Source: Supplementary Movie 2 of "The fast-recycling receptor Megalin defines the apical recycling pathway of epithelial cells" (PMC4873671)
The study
The authors use live imaging and mathematical modelling to follow Megalin, an endocytic receptor of epithelial cells, through the endosomes of MDCK (dog kidney epithelial) cells.

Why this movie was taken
It is one of three 2D movies, each pairing Megalin with a different endosome marker. A subconfluent MDCK cell was co-transfected with mMeg-HA (a shortened Megalin with an HA tag on its luminal side and the full cytoplasmic tail) and TfR-GFP (transferrin receptor, used here as a recycling endosome marker). Surface mMeg-HA was labelled at 4 °C with a far-red anti-HA antibody (647-MαHA), then the cell was warmed to 37 °C and filmed by two-colour spinning-disc confocal microscopy. Green should be TfR-GFP and red the antibody-labelled Megalin, with yellow where they overlap; the colours are inferred, not stated. Single merged panel, no drug treatment. 41 frames; the printed clock runs from 00.00 to 40:55, read as min:s, so about 1 min per frame. The scale bar length is not stated for the movie (10 µm in the related figure).

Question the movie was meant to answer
Does Megalin labelled at the cell surface come to overlap with the TfR-GFP compartment during the recording, and if so when and where?

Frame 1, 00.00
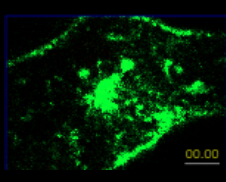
The cell is cycling transferrin receptor between its surface and its endosomes, while the antibody-tagged Megalin has not yet appeared in any endosome we can see. TfR-GFP reports every pool of this receptor, old and new. It lines stretches of the plasma membrane, sits in scattered puncta and larger bodies, and is most concentrated in a dense central cluster, probably the pericentriolar recycling compartment beside the nucleus, although the nucleus is unlabelled.

In other work, both receptors enter through clathrin-coated pits via their cytoplasmic tails and reach early sorting endosomes. From there, receptors return to the surface directly or by way of recycling endosomes. mMeg-HA keeps Megalin's full tail, so it should carry the sorting signals. Because antibody was bound in the cold, when endocytosis is blocked, only surface Megalin was tagged; warming lets that cohort enter, and the question is whether it reaches the TfR compartment.

At this starting point Megalin should be on the plasma membrane, yet none shows along the cell edge. The authors' companion 3D recording, apparently of this same cell, gives the likely reason: most tagged Megalin lies as a broad cap on the upper surface, roughly 5 µm above the TfR cluster, so this section misses it. The cluster carries almost no Megalin signal, about 2% of the display range, so its bright TfR-GFP is not bleeding into the Megalin channel.

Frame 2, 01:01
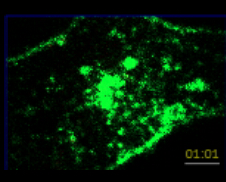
The first traces of tagged Megalin are now probably gathering in pits or very young endosomes. A few faint specks lie beside TfR-GFP: at a bright spot on the cell's upper edge, on a peripheral punctum, and on a small structure near the central cluster. A minute at 37 °C is enough for clathrin-coated pits to concentrate surface receptor and begin pinching it off, so spread-out Megalin could become visible this way. The signal is barely above noise, however, and needs to persist before it counts as uptake. The speck near the cluster is unlikely to sit on the upper surface, which lies several micrometres above this section; it could be an early carrier, or just noise.

Meanwhile, the TfR endosomes stay busy. The central cluster has changed outline, with separate bodies now at its margin, and the TfR-rich mass by the lower edge looks partly ring-shaped. Motor-driven movement, tubulation and fusion could all do this, but one-minute sampling of one plane cannot distinguish them. The cluster still shows no detectable Megalin.

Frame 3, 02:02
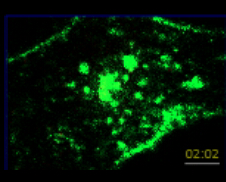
The cell may now be bringing the first tagged Megalin into TfR-containing membranes near its centre. A faint Megalin tint lies along one side of the central TfR cluster, in its short side lobe, and at the base of the large round TfR body beside it. The cluster was just as saturated with TfR-GFP a minute ago without this tint, which argues against simple bleed-through, but the signal is weak and must persist. Two minutes is early for the recycling compartment; in other cells, receptors reach sorting endosomes in about this time and pericentriolar membranes several minutes later. Because TfR also passes through sorting endosomes, overlap here need not mean recycling endosomes.

The speck at the upper edge is gone, so it does not establish uptake there; another faint one lies among peripheral TfR puncta. Meanwhile, the TfR cluster has become more compact, with discrete bodies around it, consistent with ongoing endosome movement, fission or fusion, or drift through the focal plane.

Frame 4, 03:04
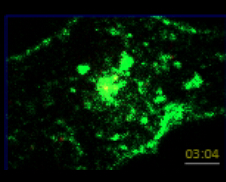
The cell is now concentrating tagged Megalin at the central TfR cluster. The faint tint of a minute ago has strengthened into distinct foci of overlap, one deep in the cluster and one on its margin toward the large round TfR body, with a weaker one in the side lobe. That round body and the TfR-rich lower edge are just as saturated yet show almost no Megalin, so bleed-through is now unlikely.

Megalin at a few spots rather than throughout suggests that the first carriers have arrived at, or fused with, particular endosomes within the cluster. Three minutes still fits sorting endosomes packed near the centre, probably alongside recycling membranes, and TfR-GFP cannot separate them.

Uptake also continues farther out. The speck among the lower-left TfR puncta has persisted and brightened, and is probably a Megalin-loaded pit or early endosome. Meanwhile, the round TfR body has moved closer to the cluster, with TfR-positive membrane between them, though fusion is not shown.

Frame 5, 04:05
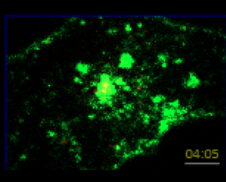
The cell is holding tagged Megalin in the core of the TfR cluster while more carriers appear elsewhere in the cytoplasm. Overlap in the core now spans two adjoining foci, so this is a sustained accumulation. The focus on the cluster's margin is gone; it may have moved inward or left the focal plane.

New Megalin specks lie against the cluster's outer flank, between the cluster and the TfR-rich lower edge, and beside a TfR punctum near that edge. The lower-left speck persists, slightly displaced. Several contain little TfR-GFP, so they are probably young endosomes, or pits, that took up Megalin with little TfR. A carrier moving between the two colour exposures could also look separate. Whether any of them feed the cluster is not shown.

The round TfR body has now separated from the cluster, so their earlier contact was not lasting fusion. The side lobe has also resolved into discrete bodies with little Megalin, suggesting that the cluster is a crowd of separate endosomes.

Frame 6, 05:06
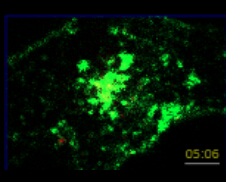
The cell now has tagged Megalin in several parts of the TfR cluster rather than mainly in its core. The cluster has spread into a branched shape. Overlap lies in a central focus, in a new arm on the side away from the TfR-rich lower edge, and more diffusely through the lower half, with a less intense peak than a minute ago. Separately loaded endosomes may have moved apart, new carriers may have arrived, or Megalin may have spread through connected membranes. The side bodies have merged into the cluster's outline again, so the last note's case for a crowd of separate endosomes is weaker; a partly tubular network remains possible.

Away from the cluster, the lower-left Megalin spot has brightened again and still holds little TfR. Single clathrin pits usually last about a minute or two, so this is more likely an early endosome gaining cargo, though a long-lived clathrin patch could look similar. Other faint specks persist near the cluster, but one-minute gaps prevent tracing them.

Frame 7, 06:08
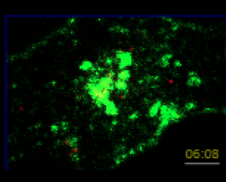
The cell keeps tagged Megalin in the core of the TfR cluster while more Megalin carriers become visible across the cytoplasm. The cluster has drawn into a compact, elongated mass, with its strongest overlap in a few adjoining foci. Two TfR bodies now lie apart on its flank, where side arms extended a minute ago, and both carry a weak Megalin tint. They probably broke away from the cluster with some cargo, which again favours separable endosomes, although thin tubules or links outside the plane could still join them.

Sharp Megalin puncta with almost no TfR-GFP have appeared far from the cluster on both sides, and another lies against its flank. These are probably young endosomes or pits, so uptake seems to continue while earlier cargo is already central. The lower-left spot has given way to two or three dimmer ones beside TfR puncta; the endosome may have divided, or separate carriers may have gathered there.

The plasma membrane has steadily lost TfR-GFP since warming. Its signal is now just over half its 00.00 level along the lower edge and about a third along the opposite edge, while the cluster stays saturated. Surface TfR may be moving inward, although bleaching would show least where the display is saturated.

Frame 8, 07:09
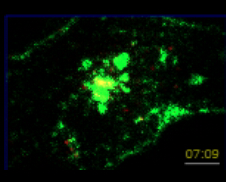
The cell now has more tagged Megalin in the central TfR cluster than at any earlier time point. The strongest overlap yet forms a broad band across the cluster's upper part, with a smaller focus below it. Continued delivery and fusion of carriers would do this, but loaded endosomes crowding together or moving into the focal plane could add to it. The large round TfR body nearby still shows almost no Megalin, so the cargo is entering only some TfR-rich membranes.

The two flanking TfR bodies have shrunk in this plane and lost most of their weak tint, so my suggestion that they broke away carrying Megalin is less secure.

Farther out, Megalin now overlaps one end of a small TfR endosome between the cluster and the lower edge, and part of the lower-left group. Carriers are probably meeting TfR endosomes there, by docking, fusion or shared uptake. The two sharp distant puncta are gone, with only dimmer specks on one side, and their fate cannot be traced.

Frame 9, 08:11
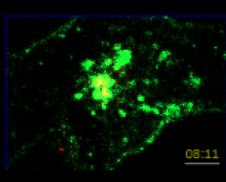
The cell now has tagged Megalin in both halves of the TfR cluster rather than mainly in its upper part. The cluster has pinched into two lobes with a small gap between them. The upper lobe's overlap is broader but less intense, while a strong focus has appeared in the lower lobe beside the gap. Megalin may be spreading through connected membranes, or separately loaded endosomes may have rearranged. The gap slightly favours the second, but the lobes still touch.

Several compact TfR bodies now surround the cluster with almost no Megalin, and the large TfR body has extended toward it, also nearly Megalin-free. Faint Megalin lies between the two, perhaps on small carriers. The cell is therefore still loading only some TfR membranes.

Farther out, the lower-left group shows one sharp Megalin spot with little TfR, and the Megalin-tipped endosome near the lower edge is no longer seen. The meetings I inferred at these sites may have been brief contacts rather than fusion.

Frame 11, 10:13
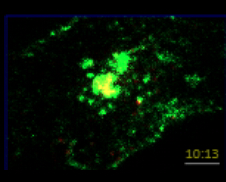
The cell is building up tagged Megalin across more of the TfR cluster. The two lobes have closed up, and their separate patches of overlap now form a nearly continuous band running through a C-shaped cluster, strongest in its lower part. Continued delivery probably contributes, along with mixing between joined membranes or tighter packing of loaded endosomes. The gap I used to favour separate endosomes lasted only briefly, so that argument is weaker.

A TfR-positive bridge linked the cluster to the large TfR body midway through the interval, then largely receded. The body gained at most a faint, passing Megalin tint. An open membrane connection should let receptor diffuse across within about a minute, so the two were probably only touching, or Megalin was held back.

Toward the lower edge, a bright Megalin spot now abuts a TfR endosome, overlapping where they meet. This could be docking, early fusion or a Megalin-rich domain of one endosome. The lower-left spot has dimmed.

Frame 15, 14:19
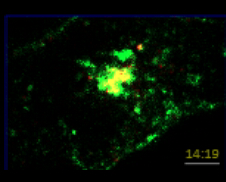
The cell has now moved enough tagged Megalin inward to fill most of the central TfR cluster. Overlap area grew by about 40% between 10:13 and 12:16, then stayed high as the cluster changed shape, so this is accumulation rather than one passing focus. About 60% of the cluster now carries clear Megalin. TfR-GFP is saturated here, but Megalin mostly is not, so the slower rise since 12:16 is not simply a display limit.

Which endosomes are filling stays open, since TfR marks sorting and recycling membranes alike. In the authors' companion recordings of other cells, Megalin at this time already covers most of the sorting marker Rab4 but under a fifth of the recycling marker Rab11. Sorting membranes probably hold much of it here, with recycling endosomes beginning to fill.

Megalin-rich spots with little TfR appear at the cluster's margins from minute to minute, probably carriers docking or small domains where Megalin is concentrated. Some could equally be leaving, since recycling may have begun.

The large TfR body remains nearly Megalin-free, even though a mixed Megalin–TfR punctum touched its edge at 13:18. A similar one now lies just beyond it, perhaps the same carrier. Toward the lower edge, the Megalin–TfR pairing did not last, which weakens my suggestion of early fusion there.

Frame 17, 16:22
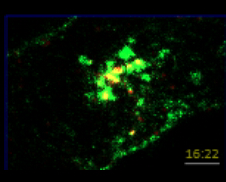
The cell is spreading its loaded TfR cluster into a chain of smaller bodies, most still carrying tagged Megalin. The cluster first opened into two lobes at 15:20, then into an arc whose bodies have separate foci of overlap. This favours several loaded endosomes pulled apart by motors, although fine tubules could still join them. The foci differ in strength, and Megalin-rich patches sit at the edges of some, so the two receptors are not evenly mixed. Overlap covers less area than at 14:19, which could mean Megalin is leaving or that membrane has moved out of the plane.

The large TfR body joined the upper lobe's outline at 15:20, then separated, still nearly Megalin-free, so this was probably contact again. The mixed punctum beyond it is gone; a similar one at the cluster margin at 15:20 may be the same carrier arriving.

New mixed puncta now lie between the cluster and the lower edge. They could be inbound endosomes or recycling carriers; their direction is not shown.

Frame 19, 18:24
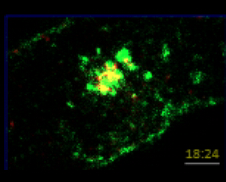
The cell has drawn its chain of loaded endosomes back into one compact cluster, and one Megalin-carrying body now seems to be meeting the large TfR body. By 17:23 the outermost body of the chain was no longer separate, and a Megalin focus had appeared on the facing side of the large TfR body. That focus is still there a minute later, at the neck of a small TfR-positive extension, while the rest of the large body remains nearly Megalin-free. Free mixing should have spread the receptor by now, so this is probably a docked endosome or a Megalin-retaining domain rather than full fusion, although overlap in projection is possible.

Within the cluster, overlap is broad again, in two strong patches with a weaker zone between them and Megalin-rich spots at the margin. The smaller overlap area at 16:22 was therefore probably rearrangement rather than net Megalin loss.

The bright mixed punctum near the lower edge is gone. A Megalin–TfR pair persists nearer the cluster, though it may not be the same carrier throughout.

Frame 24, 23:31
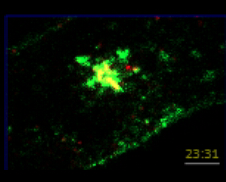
The cell's central TfR cluster stays loaded with tagged Megalin but shows less of it for a time, while small carriers beside it touch the large TfR body without filling it. Overlap formed a compact core at 19:26, then broke into separate foci and lost about a third of its area between 20:27 and 22:30 before partly recovering. It now lies in two elongated strips, one running into an arm that points toward the lower edge, perhaps a thick tubule or aligned endosomes. The dip could mean that exit briefly outran arrival, but the companion 3D recording shows no matching loss from the cluster as a whole. Loaded membrane moving out of this plane is therefore more likely.

The Megalin focus at the large body's neck gave way to a Megalin–TfR punctum just off the body at 19:26, with a Megalin-rich one nearby. Similar puncta touched its edge until 21:29, and a pair now lies clear of it. This supports docking over full fusion. Little TfR in one member suggests that the two receptors can be sorted apart, perhaps as TfR recycles away, though it could be late-arriving cargo. Over the same minutes the large body shrinks to about half its area in this plane; it may be losing TfR membrane or drifting out of focus.

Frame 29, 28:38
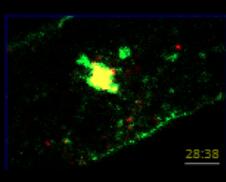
The cell has packed more tagged Megalin into its central TfR cluster: overlap area is up by nearly half since 23:31, although the TfR-positive area is almost unchanged. Megalin is therefore spreading into membranes that already carried TfR. The cluster's patchy overlap became a dense core by 25:34, then filled most of a compact mass by 27:37. Carriers may have supplied some of this: Megalin-rich puncta between the cluster and the large TfR body dimmed after 26:36, as similar spots appeared against the cluster's facing margin. Their paths cannot be traced, and tighter packing or a focus shift, suggested by the sharper plasma membrane, could also raise the overlap.

The large TfR body stays nearly Megalin-free, as does most of a TfR arm on the cluster's far side, even where it touches the loaded core. The cell therefore still keeps some TfR membranes separate.

Near the lower edge, several Megalin spots with little TfR have appeared since 27:37. They could be late uptake, recycling carriers or Megalin sorted away from TfR; their direction is not shown.

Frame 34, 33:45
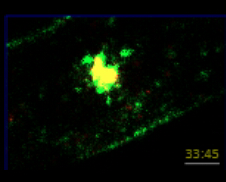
The cell is now holding tagged Megalin in the central TfR cluster rather than visibly adding much more. The dense overlap persists for five minutes, growing less than a tenth, while the cluster changes from an elongated mass to a three-lobed and then a two-lobed one. A plateau looks plausible, with retention or balanced arrival and exit, but over a third of the cluster is now saturated for Megalin, which could hide slow change.

Within the core, tiny spots with Megalin but less TfR-GFP appear from 30:41 to 32:44. They may be Megalin-retaining domains that TfR has left, but they are close to the resolution limit.

Megalin reached into the base of the far-side TfR arm at 29:40, but a minute later the TfR body there stood largely Megalin-free. The large TfR body, the cluster's lower tip and a small TfR element below it also carry little Megalin, so mixing remains incomplete.

The Megalin spots near the lower edge are fewer and dimmer. The supply need not be running out, because the companion 3D recording still shows a broad Megalin cap on the upper surface; carriers may be passing outside this plane. Isolated bright puncta at 30:41 and 32:44 show that some remain.

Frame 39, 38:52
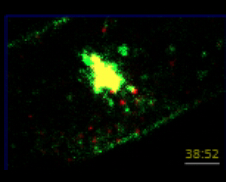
The cell's central TfR cluster is growing and carrying more tagged Megalin, while Megalin-rich carriers become conspicuous beside it. Overlap area has risen by nearly 40% since 33:45, mainly after 35:48, and by 37:51 includes the lower lobe that had been mostly Megalin-free; the plateau I favoured did not last. The TfR-positive area has itself grown by about a quarter, so much of the gain comes with a larger compartment rather than denser filling. Loaded endosomes joining the cluster, with continued delivery, would do this. Tighter packing would not enlarge it, and the companion 3D recording also shows it enlarging, so a focus shift alone is unlikely.

Two TfR bodies stay nearly Megalin-free: one on the cluster's far side that has touched it since 35:48, and what remains of the large TfR body, now under a quarter of its area at 10:13 in this plane. Some TfR membrane therefore remains separate.

On the side facing the lower edge, a mixed body with a Megalin-rich flank appears at 35:48 and joins the cluster's outline a minute later. Megalin spots then lie at the margin, and by 38:52 farther off, one capping a small TfR body. This hints at docking followed by exit, but identities are uncertain. More puncta now lie near the lower edge, some on the plasma membrane; recycling or late uptake would fit.

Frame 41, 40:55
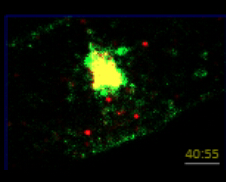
The cell ends the recording with its central TfR cluster at its heaviest Megalin load and still filling, while Megalin-rich carriers persist outside it. Overlap area has risen by nearly a fifth in the last two minutes, and the TfR-positive area by about a tenth. Overlap now reaches into the touching far-side TfR body, which was largely Megalin-free at 39:54 and is now reduced to a rim. Late mixing could do this, but so could one membrane sliding over another. The remnant of the large TfR body stays Megalin-free.

Megalin with little TfR also fringes the cluster's flank and far end. One bright, nearly TfR-free spot at 39:54 is followed by four scattered ones. They could be recycling carriers, late uptake, or Megalin sorted toward late endosomes, where cross-linking can divert receptors in other systems [PMC4700114]. None can be traced from the cluster, so the exit I suggested at 38:52 remains unproven.

Surface-labelled Megalin therefore does meet TfR: centrally from about 2–3 min, broadly by 12–14 min, and most at 41 min. In the authors' companion recordings, Megalin half-covers Rab4 within about 6 min but Rab11 only by about 19 min. The early overlap here is thus probably in sorting endosomes and the later overlap increasingly in recycling ones, though TfR-GFP alone cannot prove it.

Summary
MDCK cells carry surface receptors into endosomes, sort them, and return many to the plasma membrane. Here, antibody bound in the cold tagged surface Megalin, and warming let the cell internalise it among TfR-GFP membranes already in circulation. At 00.00 Megalin was undetectable in this section; the companion 3D movie, apparently of the same cell, shows it as a cap on the upper surface. A faint tint reached the central TfR cluster by 02:02 and became distinct foci by 03:04, while Megalin spots with little TfR appeared farther out by 04:05, probably pits or young endosomes. Overlap covered about 60% of the cluster by 12–14 min. It dipped as the cluster opened into a chain (16:22) and again around 22:30, probably because membrane rearranged or left the plane, then rose by nearly half by 28:38 and changed little until 33:45. From there overlap and the cluster itself grew together, and both were still rising at 40:55. Continued delivery is likely, since the 3D movie keeps its surface Megalin cap to the end. Bright Megalin carriers lay outside the cluster, but exit to the surface was never traced.

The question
Yes: surface-labelled Megalin comes to overlap TfR-GFP, mainly in the dense central cluster. Overlap is tentative at 02:02, distinct at 03:04 and 04:05, widespread by 12:16–14:19, and greatest at 40:55. Its absence at 00.00, and from equally bright TfR bodies later, argues against bleed-through. Peripheral overlap is smaller and transient, as at 10:13. The movie answers clearly for overlap with TfR-GFP in this one cell, but only partly for recycling endosomes: TfR also passes through sorting endosomes, and one plane at this resolution cannot prove shared membrane. The companion 2D movies help. Megalin covers half of the Rab4 (sorting) signal within about 6 min, but the first clear Rab11 (recycling) overlap comes at about 8 min and reaches half only by about 19 min. The first TfR overlap is therefore probably in sorting endosomes and the later overlap increasingly in recycling ones; these are different cells with different display settings. Megalin's return to the surface is not measured.

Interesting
1. Some TfR-rich bodies stay nearly Megalin-free, especially the large body beside the cluster, despite repeated contacts (10:13, 18:24). It also shrinks in this plane to under a quarter of its 10:13 area by 38:52. It may be a separate endosome class, or TfR-GFP held where surface cargo rarely arrives. The exclusion is fairly certain, its cause is not. Labelled transferrin uptake, Rab4, Rab11 and Golgi markers, and FRAP would test this.

2. Bright Megalin spots with little TfR persist late (one at 23:31, four at 40:55). They could be recycling carriers, late uptake from the remaining surface pool, or Megalin diverted toward late endosomes, perhaps by antibody cross-linking. Their presence is fairly certain, their direction unknown. Faster 3D imaging, Rab7/LAMP1 markers, Fab labelling and a surface-return assay would separate these.

3. TfR-GFP at the cell edge falls by more than half within about 8–10 min and stays low, while the cluster stays saturated and later enlarges. The companion 3D movie shows the same loss through the depth of the cell, so focus drift is not a sufficient cause. TfR may redistribute inward after warming, but bleaching hidden by saturation in the cluster could contribute, so confidence is moderate. Unsaturated 3D quantification with unwarmed and bleaching controls would test it.

